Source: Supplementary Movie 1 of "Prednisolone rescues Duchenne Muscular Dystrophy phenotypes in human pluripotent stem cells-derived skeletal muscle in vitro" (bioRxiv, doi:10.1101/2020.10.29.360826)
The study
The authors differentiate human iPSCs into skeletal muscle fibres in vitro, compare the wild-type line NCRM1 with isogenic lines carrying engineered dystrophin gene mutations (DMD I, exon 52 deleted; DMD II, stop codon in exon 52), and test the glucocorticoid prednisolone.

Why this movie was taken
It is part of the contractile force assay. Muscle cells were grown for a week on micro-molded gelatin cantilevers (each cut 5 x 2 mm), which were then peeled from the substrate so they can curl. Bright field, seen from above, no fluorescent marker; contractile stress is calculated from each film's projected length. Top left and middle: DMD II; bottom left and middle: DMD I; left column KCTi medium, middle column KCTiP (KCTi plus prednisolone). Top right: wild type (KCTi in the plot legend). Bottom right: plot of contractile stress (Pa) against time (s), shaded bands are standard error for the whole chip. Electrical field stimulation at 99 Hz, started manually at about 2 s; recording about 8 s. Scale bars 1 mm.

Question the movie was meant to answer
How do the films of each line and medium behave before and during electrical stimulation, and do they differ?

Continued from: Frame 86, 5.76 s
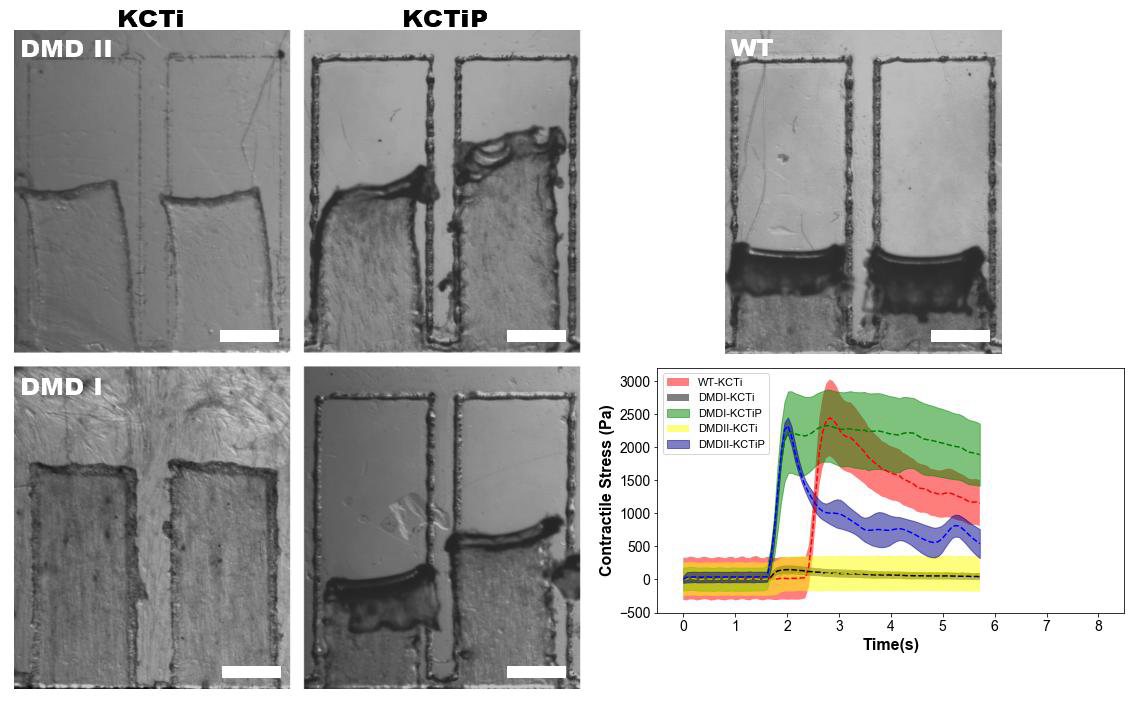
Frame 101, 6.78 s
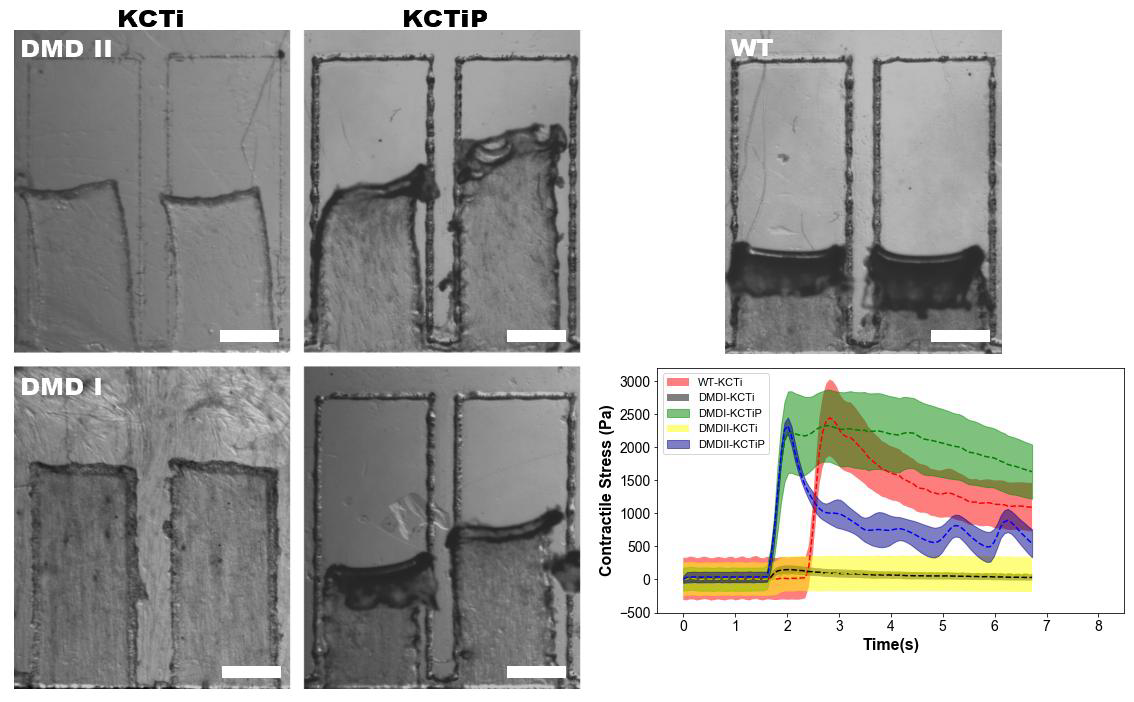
The treated DMD II fibres contract again: mean stress sinks to about 500 Pa near 5.9 s, jumps to roughly 900 Pa by 6.25 s, then falls to about 550 Pa. Both films shown pull in together near 6.5 s, by 0.1 mm on the left and 0.05 mm on the right, leaving the tips almost where they began. A repeat about 1 s after the last favours recurrent activation. Because these films showed no beat at rest, stimulation probably provoked it. Fibres may regain excitability or refill calcium stores before failing again, though spontaneous firing after the pulses ended remains possible. Skeletal fibres on separate strips are not expected to excite each other, so waves in step also suggest a shared influence, such as the field or the common tissue at the base.

Treated DMD I fibres fade faster, from about 1,900 to 1,630 Pa. The tightly folded left film opens smoothly by about 0.2 mm, whereas the right, though opening overall, contracts briefly near 6.3 s. Wild-type fibres nearly level off near 1,100 Pa, with faint waves in the left film, so residual active force is likely. Untreated DMD I remains near baseline; untreated DMD II begins to ease slightly.

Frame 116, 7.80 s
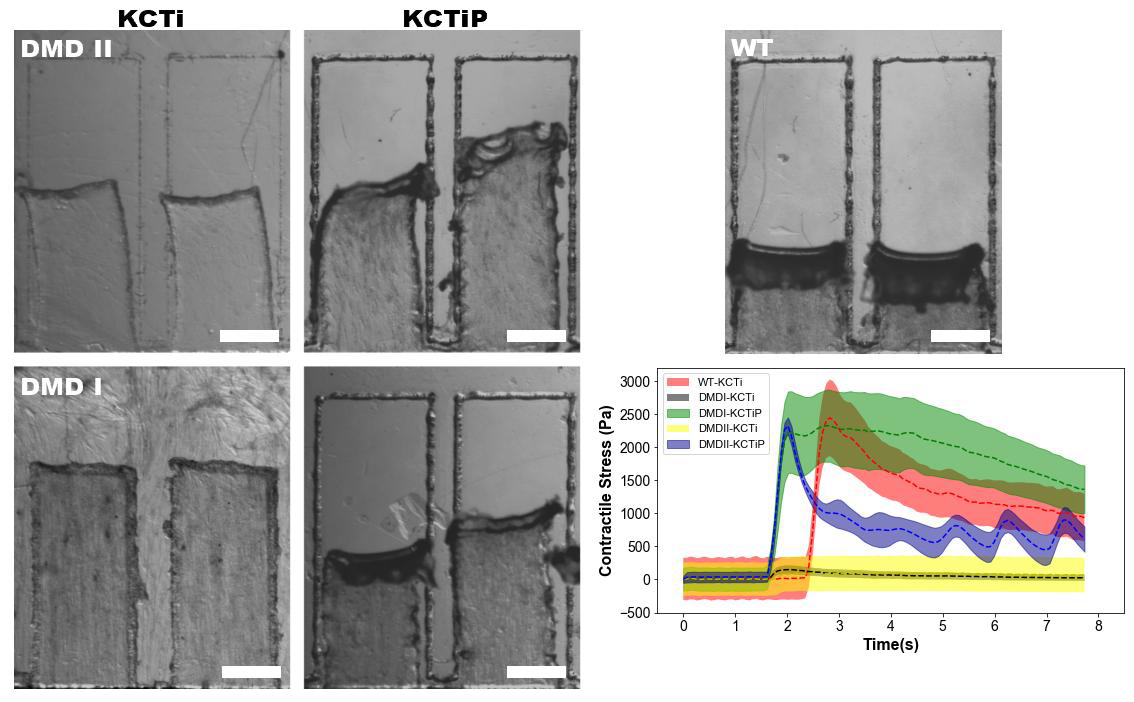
The treated DMD II fibres contract once more: mean stress dips to about 450 Pa near 7.0 s, rises to roughly 900 Pa by 7.35 s, then falls to about 600 Pa. Of the films shown, the left pulls in by about 0.1 mm near 7.65 s while the right now scarcely moves, so the rhythm is weakening in one neighbour and the large mean burst probably comes mainly from films not shown. Each trough of the mean is slightly lower while peaks do not shrink, so sustained force is ebbing but crossbridges can still be re-engaged. This favours intermittent loss of excitability or calcium release over worn-out myosin, though no calcium or voltage was measured.

Treated DMD I fibres decline from about 1,630 to 1,370 Pa, the folded left film opening by roughly 0.2 mm. Wild-type fibres slip to about 930 Pa, so the levelling I noted was temporary.

Untreated DMD I fibres are back near baseline, and untreated DMD II keep about 0.06 mm of shortening. Prednisolone therefore accompanies much larger evoked force in both mutants, but sustained activation still differs between them; without treated wild type, mutant-specific rescue cannot be separated from a general effect.

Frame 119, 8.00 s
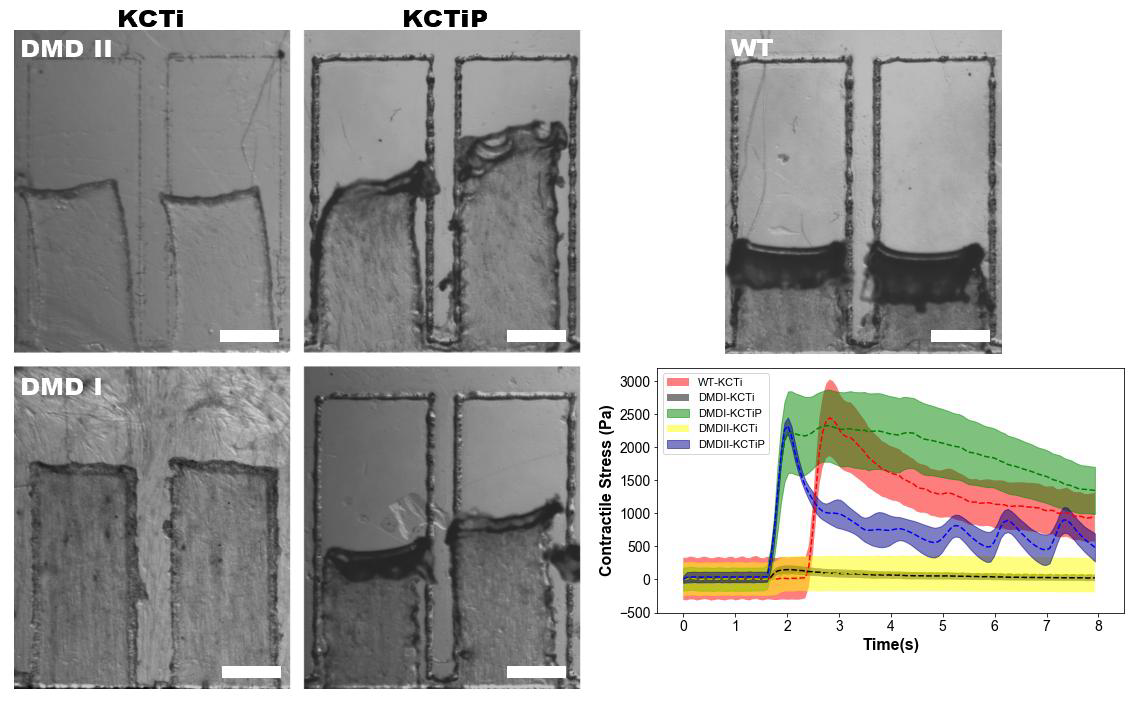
The treated DMD II fibres finish relaxing from their latest burst, with mean stress falling from about 600 to 480 Pa, close to the preceding trough. The recording ends before another burst could appear, so whether the rhythm would persist is unknown. The other films scarcely move: treated DMD I fibres hold near 1,350 Pa and wild type near 950 Pa. Untreated DMD I has almost returned to baseline, whereas untreated DMD II keeps over half of its tiny shortening, about 0.05 to 0.06 mm.

At the end, treated DMD I fibres keep nearly 60% of their highest mean stress, wild type about 40%, and treated DMD II about 20%. Within the treated DMD II pair, however, the left tip keeps about half of its peak displacement and the right a tenth. The remaining force probably mixes residual crossbridge activity with slow elastic recovery, since the end of stimulation is not marked. Peak force therefore looks similar in these three groups, while endurance differs. With two films shown per group and wide bands, that difference could reflect variable cultures or folding as much as mutation. Untreated weakness could mean failed excitation of most fibres, weak contractile machinery or too little muscle, which film bending alone cannot distinguish.

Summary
Muscle fibres lying along thin gelatin strips shorten when excited and bend the free tips toward the base; elastic tissue and gelatin resist. Until about 1.6 s every film held a steady resting curl without visible beating. Prednisolone-treated fibres of both mutants then contracted, reaching roughly 2,200–2,300 Pa near 2.0 s as their tips swept in by about 2 mm. Untreated mutants also answered, but barely: DMD I tips moved 0.10–0.16 mm (about 150 Pa) and then recovered, while DMD II tips moved under 0.1 mm from about 1.83 s and held it. Wild-type fibres began at about 2.4 s, probably because of manual switching, and peaked near 2,450 Pa at 2.85 s. Smooth rises fit fused tetanus, although single twitches could not be resolved.

Force then faded differently. Treated DMD II fibres lost half within about 0.6 s, yet both films shown kept re-contracting in step from 3.0 s on, every 0.8–1.1 s; the chip mean shows bursts near 5.3, 6.25 and 7.35 s. Treated DMD I fibres held a plateau to about 4.7 s before declining to 1,350 Pa; wild type fell to about 950 Pa. Fading excitability or calcium release probably contributed, but neither was measured.

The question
Partly answered. Before stimulation (0.00 s) all films are still but curled to different degrees. The 1.90 and 3.73 s frames show strong evoked contraction in wild type and in both treated mutants, against very weak responses in both untreated mutants. Later frames (5.76, 8.00 s) show different endurance. Prednisolone is thus associated with much greater evoked force in both mutants. The movie cannot show whether this is dystrophin-specific, because treated wild type is missing; a general boost cannot be assumed, since a high dose of another glucocorticoid lowered force in engineered normal mouse muscle (PMC5590463). Nor does it show whether muscle amount, excitability or contractile strength changed. Two films per group, wide bands and an unmarked stimulus end limit comparison.

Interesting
First, force comes back in waves. They are clearest in treated DMD II, but smaller ones occur in a treated DMD I film and in wild type, and dystrophin-corrected and untreated patient-derived films in the companion recording wave too, so neither the mutation nor prednisolone is required. Excitability or calcium release may fail and recover under continued pulses, or fibres may fire spontaneously; reduced excitability accompanies force loss after lengthening contractions in mdx mouse muscle (PMC4952281). I am confident of the waves, unsure of their cause and of why the plotted late bursts precede the shown tips by about 0.3 s. Imaging calcium and voltage with logged pulses, then stopping stimulation mid-rhythm, would separate the explanations.

Second, similar peaks hide different endurance: at the end treated DMD I fibres keep nearly 60% of their highest stress, treated DMD II about 20%. The mutations may affect sustained activation differently, but culture variation or tight folding is equally possible: the two treated DMD II films themselves keep about half and a tenth of their displacement. Test more differentiations and clones, with isometric force at several frequencies.

Third, resting curl does not track evoked force: untreated DMD II films curl to just over half their length yet move less than 0.1 mm, while flatter treated films contract strongly. Passive or non-muscle tension, or gelatin stress, could hold that curl. I am moderately confident of the mismatch. Myosin inhibitors, cell-free gelatin strips under the same pulses and staining for myosin heavy chain would identify the source and show whether that small sustained shift is muscle at all.

